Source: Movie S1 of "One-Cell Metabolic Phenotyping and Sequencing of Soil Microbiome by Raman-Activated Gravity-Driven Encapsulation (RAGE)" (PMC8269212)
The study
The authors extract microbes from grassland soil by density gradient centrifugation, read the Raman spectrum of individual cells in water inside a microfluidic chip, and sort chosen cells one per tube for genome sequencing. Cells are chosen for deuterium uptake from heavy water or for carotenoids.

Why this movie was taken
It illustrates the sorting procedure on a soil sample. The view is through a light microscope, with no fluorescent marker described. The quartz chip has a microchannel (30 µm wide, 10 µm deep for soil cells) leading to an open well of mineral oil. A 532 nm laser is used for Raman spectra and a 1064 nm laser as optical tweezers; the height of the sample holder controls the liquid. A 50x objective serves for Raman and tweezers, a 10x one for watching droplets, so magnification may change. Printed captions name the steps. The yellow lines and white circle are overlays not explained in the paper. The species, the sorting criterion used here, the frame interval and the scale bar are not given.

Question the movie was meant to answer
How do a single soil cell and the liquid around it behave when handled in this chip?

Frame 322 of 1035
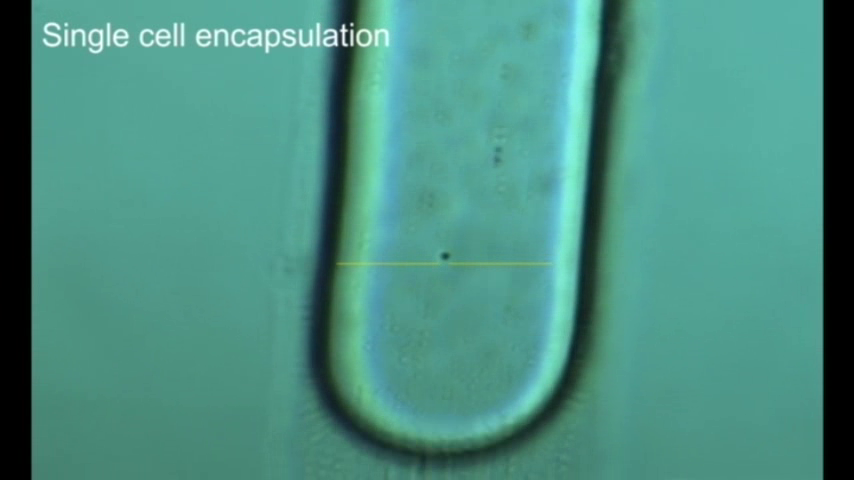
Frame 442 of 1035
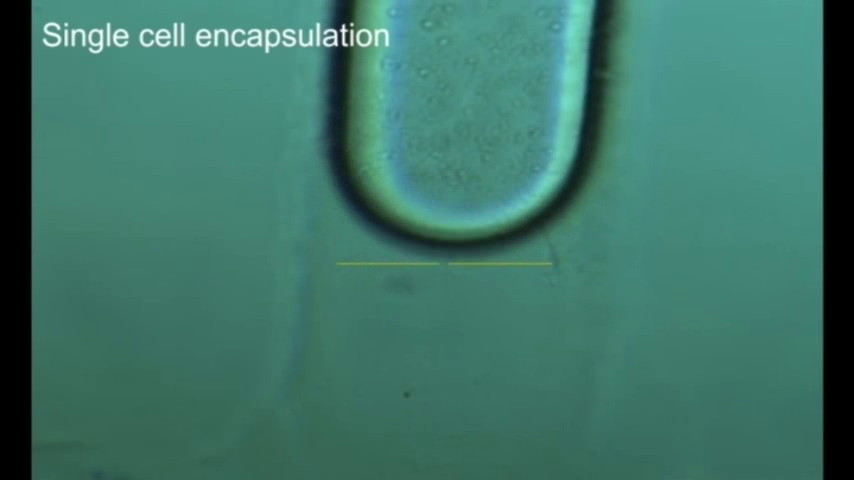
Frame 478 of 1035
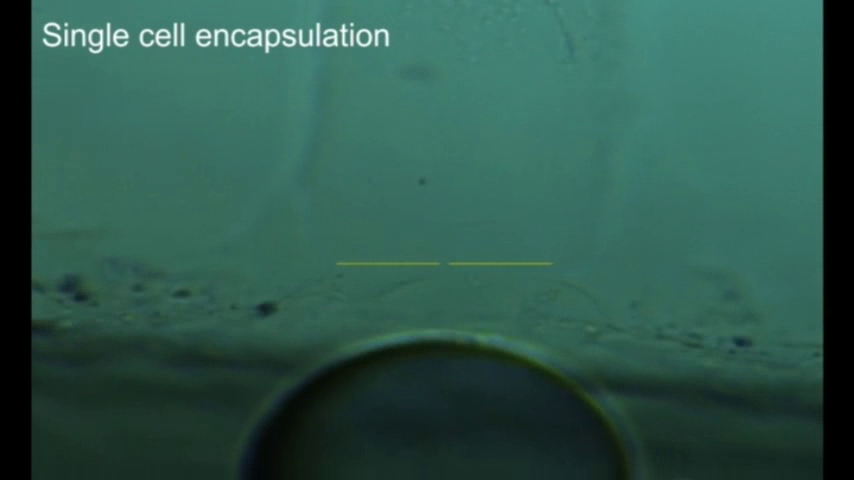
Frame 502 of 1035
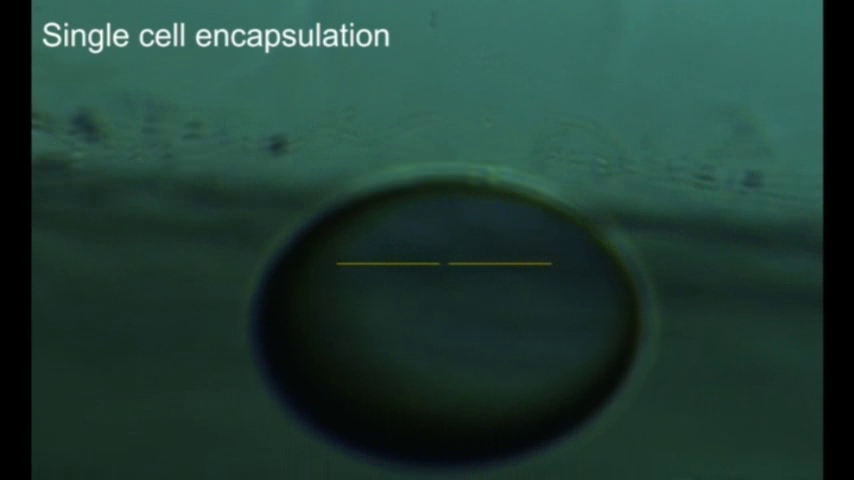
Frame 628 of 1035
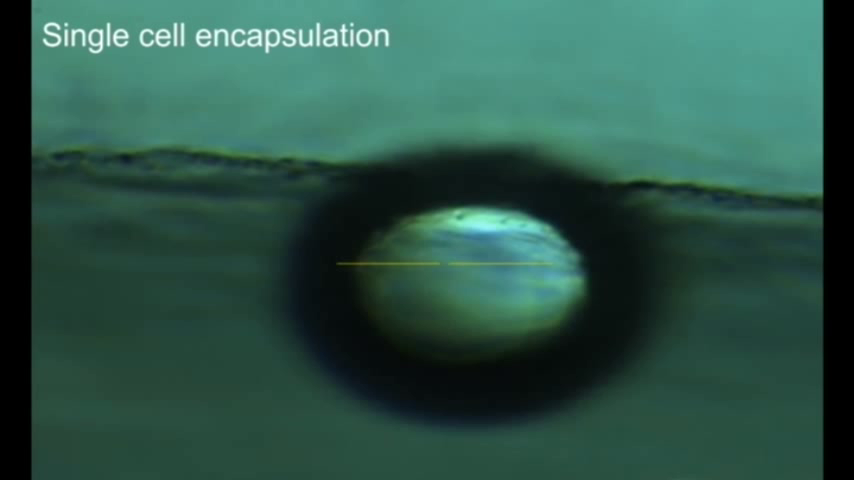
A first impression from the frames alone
Droplet seems to need much more water than the visible front supplies, so it may sweep in a long stretch of soil suspension. Seen: the front ends only about 20 to 25 µm further back relative to fixed quartz marks at 431 than at 403, if the channel is 30 µm wide. A droplet of about 35 to 45 µm then sits outside. Calculated: the stated 30 x 10 µm cross-section holds at most about 0.3 pL per µm of length, so the front's net retreat supplies under 8 pL. The droplet's estimated 25 to 45 pL equals about 80 to 150 µm of channel. Inference: most of the droplet came from upstream water during the surge, or during time hidden by a cut. That length is comparable to or longer than the roughly 75 µm over which the trap carried the cell away from its neighbours. Purity may therefore rest on the neighbours being stuck to the quartz rather than on distance alone, and free cells and dissolved DNA upstream could enter.

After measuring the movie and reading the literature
Sorting droplet probably holds mostly upstream water
In the one droplet filmed, the water around a chosen soil cell is probably about three to five times what the visible retreat of the water front supplies, so most of it likely came from further up the channel; none of the 37 small objects tracked just upstream moved with it, and whether unseen cells or DNA came along is untested.

To sort one soil cell, the operator drags it by laser to the tip of a water thread and pushes the tip into oil so that a drop breaks off. The first reader thought the drop too big for the water that visibly left. First the limits: this is one event; scale, channel profile and droplet height are uncalibrated; the drop's growth is off-frame. No tracer or uncut recording exists here.

Seen. Against chip marks the front advances 381 px, surges out of view at 413, recoils at least 216 px by 415, and later withdraws further. No splice is visible. The reader's 403-431 retreat is 143 px, about 15-22 um.

Calculated. The drop is 1.32-1.33 times wider than tall. Much of that is probably sideways stretching of the movie, but the meniscus suggests only 1.10-1.25. Taking 30 x 10 um, the drop is 2.9-5.5 times the recoil volume, and 43-151 um of channel would have come from upstream. A ruler from Fig S1A gives only 1.3-1.8; lens resolution argues against it, not conclusively. The trap travel was 78-115 um, so the two lengths are comparable, as the reader said.

Explanation, inferred. A thread reaching a step swells into a drop fed from behind, pinches and recoils; a diameter near four channel depths fits the published 3.5-7 (similar growth). Methods say the holder is raised to do this, so inflow from upstream is expected.

Neighbours. Across the surge, 37 of 37 upstream objects stayed fixed, while the target moved and left. In the earlier advance the target travelled about 261 px past the wall. Over 385-399, 151 of 166 object-steps were still; the 15 exceptions are mostly small jumps that reverse around frame 391, probably a blended frame. But the view covers only part of the feeding stretch, and many objects look like residue also present under oil. A static-stretch test left up to 15 of 55 blobs changed, perhaps focus, perhaps free cells.

Paper. It already blames co-encapsulated DNA and runs empty droplets; NCD1 and NCD2 lack a 16S band. Three mock reactions carry 12.8-17.6% foreign reads, above the 1.33% the text gives: compatible with carry-over, not proof. Figs 1, 3, 4, 5, 8 and S1 show no droplet volume.

Verdict: the mismatch is probably real and ordinary for this kind of droplet maker; contamination of this droplet is not shown.

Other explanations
1. Scale error, channel in view narrower than 30 um. For: Fig S1A ruler gives 1.3-1.8. Against: zoom and crop differ; dot widths would beat the lens limit. About 15%.
2. Droplet flat or truly ellipsoidal. For: height unmeasured, it touches the well wall; the meniscus cap gives a smaller stretch (1.10-1.25) than the droplet (1.33), so part of the ellipse may be real. Against: even a spheroid with no stretch gives a ratio of 2.9-4.1; a disc would need to average only about 6-7 um thick to match the retreat (inference). About 12%.
3. Older or merged droplet, or hidden time. For: well off-frame until about 459. Against: no splice at 411-415; surfactant in the oil. About 15%.
4. A second whole cell entered this droplet. For: upstream water probably enters; three mock one-cell reactions in Table 1 have 12.83%, 17.61% and 13.51% reads of another member. Against: 0 of 37 tracked objects moved; both soil empty droplets shown (NCD1, NCD2) lack a 16S band; mock empty droplets carry at most 1.15% reads of any member. About 10%; untested here.

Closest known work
Nearest for mechanism: PMC10330193 (opened, passages): step emulsification, diameter 3.5-7 x channel height, set mainly by height; wide flat channels, no cells. PMC10055132 (opened, passages): meniscus reaches nozzle edge, rapid drop growth, neck pinching; no cells. Nearest for the device: PMC8269212 (source, opened): co-encapsulated DNA and empty-droplet controls. PMC10521720 (opened, passages): same chip, wet-etched, about 30 x 10 um, hydrophobic for droplet size, window about 500 um from the well, free-floating DNA discussed. PMC9723661 (opened, passages): RAGE on sewage, no 16S product from empty droplets. Left as new: only the one-event volume estimate and the object tracking across the surge. The original RAGE paper (Xu 2020, Small, cited) was not found in PMC nor opened and may give droplet volumes.

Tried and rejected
Right-edge wall tracking failed at 415 and 345-361 (moving meniscus in the template; it produced 805 changed pixels at 353-361); interior and wall-dot registration used instead. Other a check pairs with changed pixels in the upper region: 345-353 (32), 361-369 (12), 387-391 (27), 395-399 (5); re-tracked object by object in checks. Tip detection fails at 411-413 (front off-image), so the recoil is a lower limit. Brownian test in static stretches (219-229: 1 of 54 blobs changed; 199-207: 15 of 55; 87-115: 12 of 48) is inconclusive: frame interval unknown, focus drifts, and the changed blobs may include free cells. My earlier claim that meniscus and droplet give the same stretch was narrowed after the cap fit.

